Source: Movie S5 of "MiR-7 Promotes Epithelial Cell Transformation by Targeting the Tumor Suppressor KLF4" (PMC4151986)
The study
The authors make stable clones of two human epithelial cell lines, HaCaT (skin keratinocytes) and A549 (alveolar adenocarcinoma), that carry an empty vector (pcDNA), overexpress miR-7, or overexpress miR-7 together with the transcription factor KLF4. They compare the clones in tests of growth, migration and tumour formation.

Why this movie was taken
It is part of the wound-healing assays. It shows one A549 clone that stably overexpresses miR-7; a separate movie shows an empty-vector A549 clone. Cells were grown to full confluence in a culture dish and the layer was scratched with a plastic pipette tip. Recorded on a Nikon TE300 inverted microscope. The image is a single greyscale panel without colours or labels; no fluorescent marker is mentioned. No clock or scale bar is visible in the frames seen, and the frame interval and length of this recording are not stated; the photographed assays were followed at 0, 12, 24, 36 and 48 h.

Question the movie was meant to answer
What do A549 cells overexpressing miR-7 do after the layer is scratched, and does the cell-free area change over time?

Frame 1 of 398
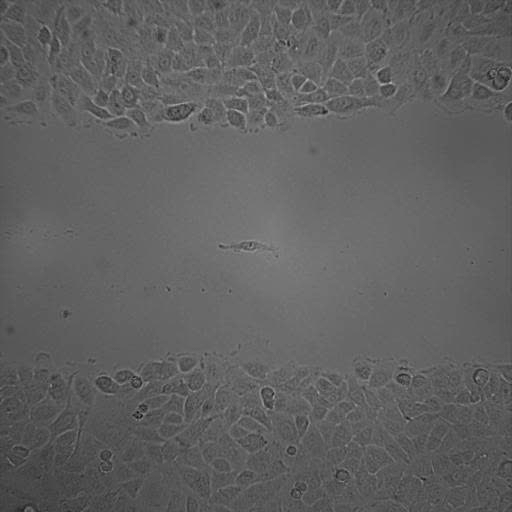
Two sheets of A549 cells, human lung adenocarcinoma cells of alveolar epithelial origin, face each other across a strip the pipette tip has stripped bare. Behind each margin the cells are still packed edge to edge, as expected of a confluent epithelium, where neighbours hold one another by junctions and contact restrains their movement. In other scratched epithelia, losing neighbours on one side and gaining free substrate makes margin cells polarise: Rac-driven actin assembly pushes out lamellipodia, new adhesions grip the dish, and followers are pulled along through junctions. Division can add cells too, so a shrinking gap would not by itself measure migration. This clone carries excess miR-7, which represses target mRNAs; elsewhere these include EGFR and PAK1, both pro-migratory, but effects depend on the cell type. The test is whether these cells can still re-cover the gap.

For now the wound is wide open. Thin, ragged fringes already project from both margins, probably early lamellipodia, although membrane torn by the scratch could look similar. One spindle-shaped cell lies alone mid-gap, attached and stretched out, probably a survivor of the scraping. Scattered round, refractile cells in and on the sheets could be dividing, loosened or dying; a still frame cannot tell.

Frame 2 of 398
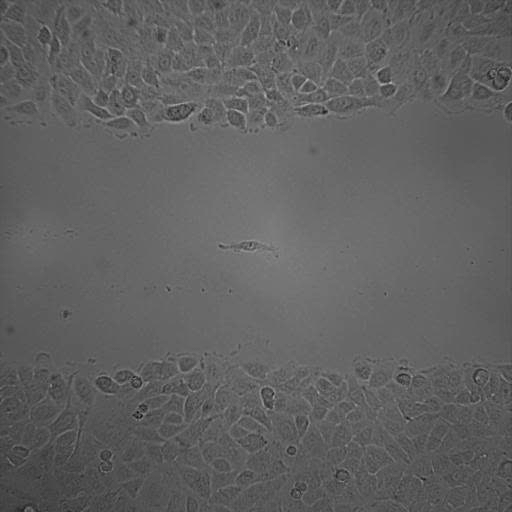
The epithelium cannot be judged for movement over this step, because frame 2 is the same image as frame 1 shown again: both margins, their ragged fringes, the lone spindle-shaped cell in the gap and the rounded cells in the sheets have exactly the same outlines and positions. No time has passed for the cells, so their stillness is not a pause in crawling. In general, lamellipodia can extend and fold back within minutes, but moving a cell body by its own width, which needs repeated rounds of protrusion, adhesion and rear release, usually takes an hour or more in epithelial cells.

The stillness therefore cannot be credited to miR-7, and it does not settle whether the fringes are active lamellipodia or membrane torn by the tip. Fringes that are alive should ruffle and change shape, while torn remnants should stay put or be overrun.

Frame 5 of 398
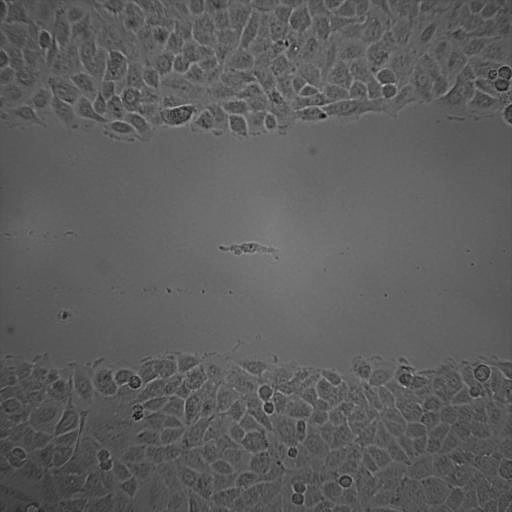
The margin cells are now remodelling their free edges without yet moving the sheet. Along the upper wound edge, ragged bits of fringe have merged into a smoother, arched rim in front of a small group of cells, while the cell bodies behind have shifted only slightly. Fringes that reshape like this are probably living lamellipodia rather than torn membrane, though slightly sharper focus adds some apparent detail. Actin-driven protrusion can therefore start despite excess miR-7; whether it becomes sustained advance is still open, as the gap is essentially as wide.

In the lower sheet, one elongated, refractile cell has become two adjoining round ones, most likely cytokinesis, so cells may still be cycling near the wound. The lone cell keeps its ends in place, but its outline has become knobbly. This looks like blebbing, where cytoplasmic pressure lifts membrane off the actin cortex; it could be stress, early death or weak adhesion.

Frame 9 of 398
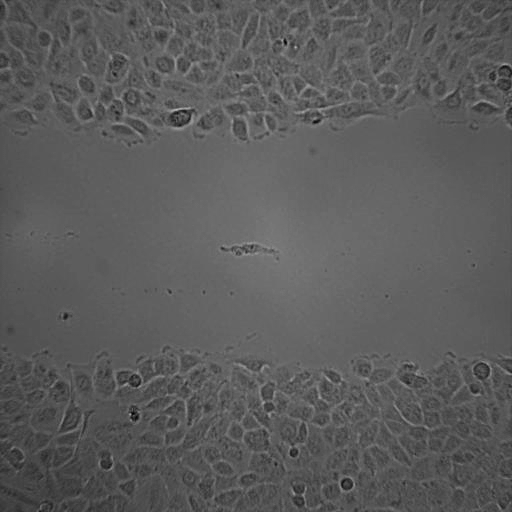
The margin cells on both sides are now actively probing the bare substrate, with more protrusion than body movement. Along the upper edge the rims have broken up and re-formed as scalloped lobes with thick, folded tips. In the lower sheet several edge cells have pushed out new arched fronts, and one has spread into a broad triangle. Such turnover supports living lamellipodia: actin assembly pushes the membrane out, and tips that fail to adhere probably lift and fold back as ruffles. Edge cell bodies have shifted only a little, so the gap has barely narrowed.

Within both sheets, paired round cells have flattened into polygons. This is how daughters re-spread after mitosis as they rebuild adhesions, so it strengthens the case that this clone is still dividing near the wound.

The lone cell keeps nearly the same knobs and ends. Active blebs usually retract within minutes, so my earlier blebbing reading is weaker; it may be a dying or dead remnant.

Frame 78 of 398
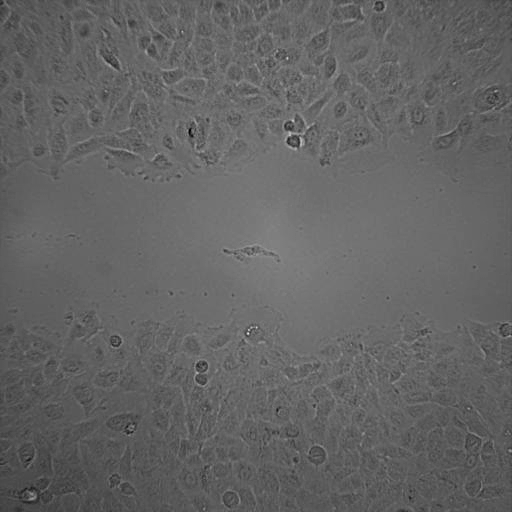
The wound is closing: both sheets have advanced, cutting the cell-free strip by roughly a third, while the lone cell and debris stayed put, so the tissue itself moved. Protrusion has become sustained advance, and excess miR-7 does not abolish it. Whether miR-7 slows the advance needs the empty-vector clone.

Margin cells drive broad, thin lamellae ahead of their bodies, one edged with ruffled tips. Cells behind them follow, but less and less with distance: those at the margin have moved about one cell width, those some four cells back only about a tenth of that. The sheet is therefore spreading out, probably as leaders pull through junctions and crowding eases, although cells added by division within the sheet would also give such a gradient.

Division continues: paired round daughters have re-spread in both sheets, and a cell at the upper edge rounded up into an adjoining pair. A cell has probably died there too. A cluster of round cells just behind the upper edge became three bodies; the outer two flattened, while the middle one stayed round with a dense, dark crescent, as condensed chromatin would look, and is now shrinking between them. Airway epithelial cells can ingest apoptotic cells (PMC7448217), so neighbours may be clearing it.

The lone cell still has not crawled, supporting a dead remnant.

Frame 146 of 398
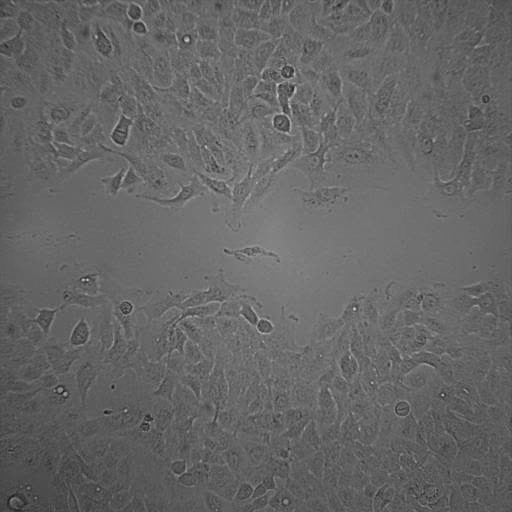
The sheets keep closing the wound, removing roughly 40% of the gap left at the last note, but the margin cells now advance less uniformly. At the upper edge, the broad lamellae have given way to elongated, tapering cells with clefts between them. One group forms a finger led by a narrow, rounded lamellipodium, and a stippled cell sits almost free ahead of its neighbours. Leaders are probably pulling harder than their junctions hold, so crawling is partly individual; loosened adhesion is a guess, as is any link to miR-7.

Division now feeds the front directly. At the lower edge, one cell rounded up and split in two, and the daughters have begun to separate and re-spread; at the upper edge, a round pair flattened into triangular cells. Each of these stages lasts only one or two new images, which arrive at a regular pace with repeats in between, so mitotic rounding and splitting are quick compared with the slow advance of the margins. The crescent-bearing body behind the upper edge has broken down to small granules, as expected if neighbours digested it.

The mid-gap remnant has not moved, even with a leader's tip close by.

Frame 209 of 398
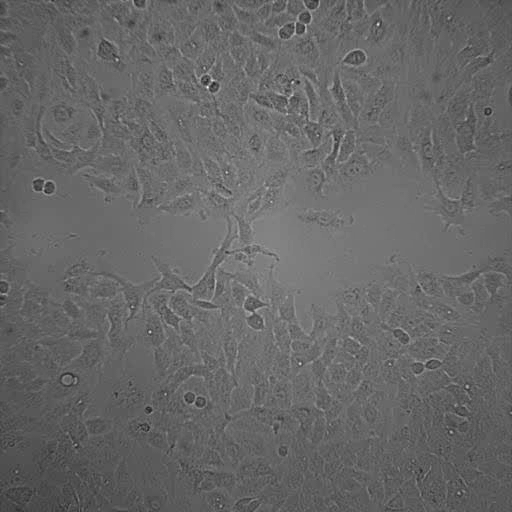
The two sheets have made their first contact across the wound, and newly divided cells made it. The upper finger's leader had stretched a thin process as far as the remnant, then let go, rounded up where it stood and split in two; its daughters re-spread, and the forward one reached into the gap again. Almost together, a lower-margin cell rounded up and split, and one daughter elongated within a few images, crawled past the remnant and met the upper cell, then extended alongside it. Mitosis thus interrupted crawling only briefly and placed fresh cells at the front. Contact can suppress protrusion and let junctions form, but this movie has no junction marker, so only touching is shown. On either side of this bridge the gap remains open, though about a third narrower than at the last note.

The stippled cell has moved further in, about one cell width, and stands clear of the upper sheet, supporting partly individual migration.

Other cells are dividing as well: one upper-margin cell away from the bridge rounded up and split into two, and a rounded cell deeper in the upper sheet shows a bar, probably a metaphase plate.

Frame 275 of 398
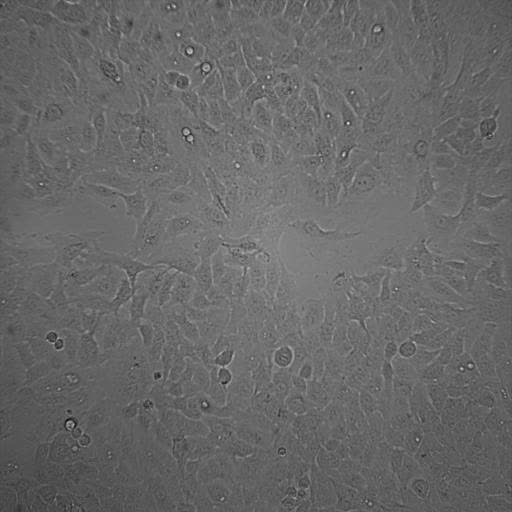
The first bridge between the sheets has become a broad span of cells, and the margins have also met at a second site, leaving the wound as two separate pockets with well under half of the previous open area. Cells from both sides have probably crawled in beside the bridge, shortening the open margin as contacts spread sideways, though individual leaders elsewhere also contribute. Without a junction marker, a restored epithelial seal cannot be confirmed.

The stippled cell has become a spindle with a long, tapering process along the gap, but has moved little: it is polarised without yet crossing. Cells now surround the mid-gap remnant, further supporting passive, dead material that the epithelium grows around.

Division continues behind the front. In the lower sheet, an elongated cell rounded up and then split; another round cell divided and its daughters flattened. New cells may relieve stretching of the sheet, but cannot be separated here from migration.

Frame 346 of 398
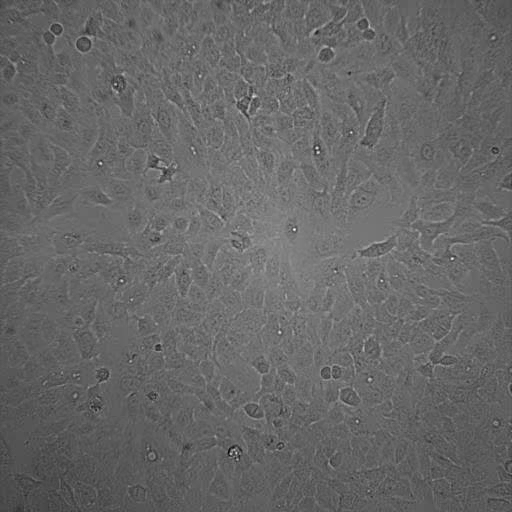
The wound is now nearly closed: cells have covered all but a faint, smooth trace of one pocket, and the other has shrunk to a small, smooth patch on the far side of the bridge. Thin lamellae may already extend into both, since flat edges give little contrast here. At the rim of the patch, one flat cell has drawn up into a compact, tapered spindle; it could be crawling, retracting or starting to round for mitosis. The stippled cell can no longer be followed; it has probably spread among its neighbours.

Cells of this clone are still dividing in the re-covered tissue. Above the old wound, a flat cell rounded up and then split into two spiky daughters, probably tethered by retraction fibres that guide re-spreading. A round cell in the lower sheet also became a pair, and several refractile cells in the filled pocket flattened. Contact with neighbours has therefore not stopped cycling.

The remnant, unchanged in the open gap, has folded into a compact body only after living cells closed round it, so they have probably pushed it together or engulfed it. Excess miR-7 has not prevented near-closure; whether it delays it needs the control.

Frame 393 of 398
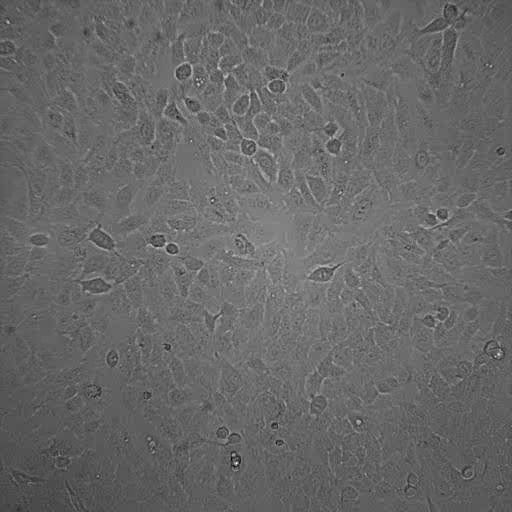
The cells have finished re-covering the scratch: faint cell outlines run through the last patch, and no open strip remains. Dividing cells helped to fill it. The spindle at its rim rounded up and split at once, and a second elongated cell, reaching in from the upper side, did the same; flat cells then lay across the space. The former margins are one continuous-looking layer, although a restored junctional seal cannot be shown. A featureless area in the upper sheet is weak evidence for an opening, because video compression has flattened it.

Cells are still cycling after closure. On the old wound line, an angular cell rounded up and split into two small daughters. In the upper sheet, a cell carrying a transverse bar divided at right angles to it, as expected if the bar was a metaphase plate. Nearby, a spindle-shaped cell rounded up, still trailing a thin process, and shows a bar of its own. Many of its compact, sharply bordered neighbours are recent daughters: at least five cells in that part of the sheet divided in this interval.

This clone with excess miR-7 therefore migrates, divides and closes the wound; whether it does so faster or slower requires the control on a known time scale.

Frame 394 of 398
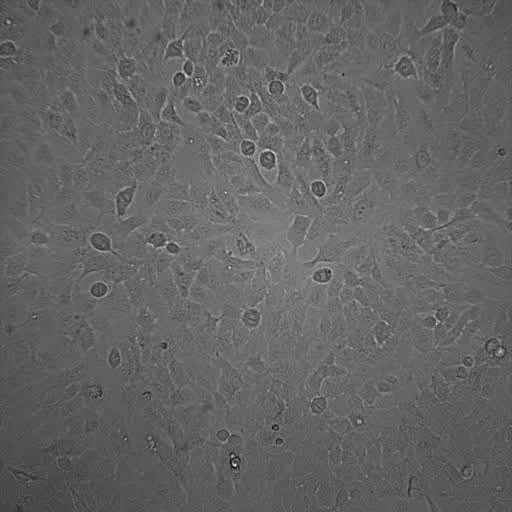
Several cells enter mitosis in the re-covered layer within this one step. Cells that were angular or spindle-shaped, two beside the old wound line and one closer to its middle, have become smooth and rounder, so their sharp borders were probably early mitotic rounding. In the upper sheet a flat cell has drawn into a sphere inside a pale, tapered outline, probably membrane or retraction fibres left behind as adhesions release and cortical actomyosin tension rises. Another round cell there has split into two daughters, while two earlier pairs have flattened back among their neighbours. One round cell still carries a bar, probably a metaphase plate awaiting anaphase.

A newly refractile, coarsely granular cell in the upper sheet could instead be stressed or dying. No wound reopens clearly. This step is an ordinary one between two successive images, no larger than those before it, so one interval is long enough for a cell to round up or to divide. Neither closure nor excess miR-7 has stopped cycling.

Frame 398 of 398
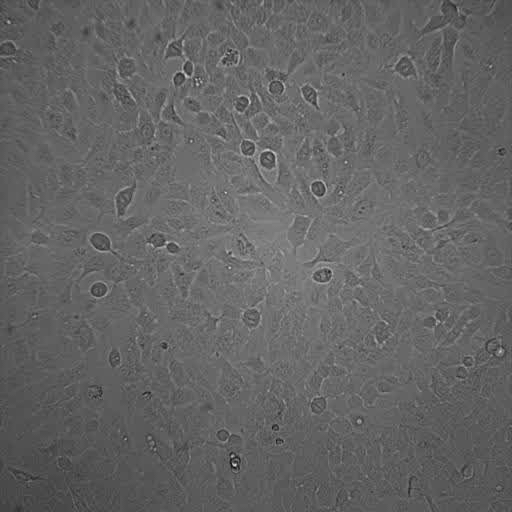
The layer does not visibly change over these last frames. Rounded cells, daughter pairs, the cell with a bar and the sphere inside its pale, tapered outline all keep their shapes and places. These frames repeat one image, so the stillness does not show that mitoses have stalled or movement has stopped.

The movie therefore ends with the scratch re-covered and some cells still apparently in division. Rounded cells stand out by contrast, but they are a minority, and most of the layer is flat, spread cells. The smooth area in the upper sheet is weak evidence for an opening, since video compression can erase the faint texture of thin cells.

A549 cells with excess miR-7 thus closed this gap by leader-cell crawling and spreading, and by division at the front, where daughter cells formed the first bridge and settled at the last patch. How much each added overall, and whether miR-7 changed the pace, this movie alone cannot say.

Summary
A wounded epithelium closes when margin cells gain free space, polarise and crawl, pulling or followed by neighbours, while division adds cells. This A549 clone with excess miR-7 did that. By frame 9 its margin cells were remodelling lamellipodia-like fringes. By frame 78 broad lamellae led both sheets and the gap was about a third narrower. Cells behind the margins moved wound-ward too, by an amount that fell from about one cell width at the edge to almost nothing several cells back, so the sheets were spreading. By frame 146 leaders had become elongated, with clefts between them. Between frames 172 and 202 a leader on each side rounded up and divided, and daughters from both made the first bridge. By frame 275 two pockets remained, by frame 346 one clear patch and a faint trace of the other, and by frame 393 no open strip. Cells rounded, split and re-spread throughout, including after closure, and at least one near the upper edge probably died. The mid-gap remnant never crawled and was grown around, then compacted. The 398 frames hold about 94 images at a regular pace, each repeated four or five times. No clock is visible, so these times are frame numbers only.

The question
The cells extend protrusions, crawl and spread into the wound, divide, and re-cover it; the cell-free area falls from nearly half the field to no visible open strip. The movie answers this clearly: compare frame 1 (open), 209 (first bridge), 346 (small patch) and 393–398 (re-covered). Thin cells give little contrast, so a tiny residual opening or an incomplete junctional seal cannot be excluded.

The movie alone does not show whether miR-7 speeds or slows closure. In the matching empty-vector movie, with the same number of images, a strip is still open at the end, but that scratch began about 30% wider. By frame 146 the control had covered about 29% of the field and the miR-7 clone about 27%. If the two share a time step and magnification, which is not stated, their margins advanced at similar rates early on, and the miR-7 clone's earlier closure owes much to its narrower scratch. This pair gives no sign of the slowing reported when A549 cells were transfected with miR-7 mimics, attributed to loss of FAK (PMC5363598), but one field of one clone cannot exclude it. Several clones and fields, matched scratches and a known time scale are needed; blocking division would separate migration from cell addition.

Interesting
1. Leaders separate from neighbours, and one stippled cell stood clear of the upper sheet (frames 146–209). Junctions may be weak relative to traction, through miR-7 or simply as a trait of A549; the control also shows separated edge cells. The separation is fairly certain, the cause is not. Test: E-cadherin imaging and cell tracking in both clones, with a miR-7 inhibitor.

2. Dividing cells sit at decisive places: both sides of the first bridge (frames 172–202), the rim of the last patch (346–352), and a cluster in the upper sheet near the end (369–394). Stretch may promote mitosis, as in other epithelia, or contact inhibition may be weak. The divisions are certain; local enrichment is only an impression, and some round cells may be dying. Test: map phospho-histone H3, EdU and cleaved caspase-3 by distance from the wound.

3. Behind the upper edge a round body with a dense, dark crescent appears between two re-spreading cells, shrinks and is gone by frame 146. It is probably a cell that died, perhaps during or just after division, and was engulfed by neighbours, as airway epithelial cells can do (PMC7448217). Confidence is moderate for death and low for engulfment. Test: a caspase reporter with membrane and lysosome labels.

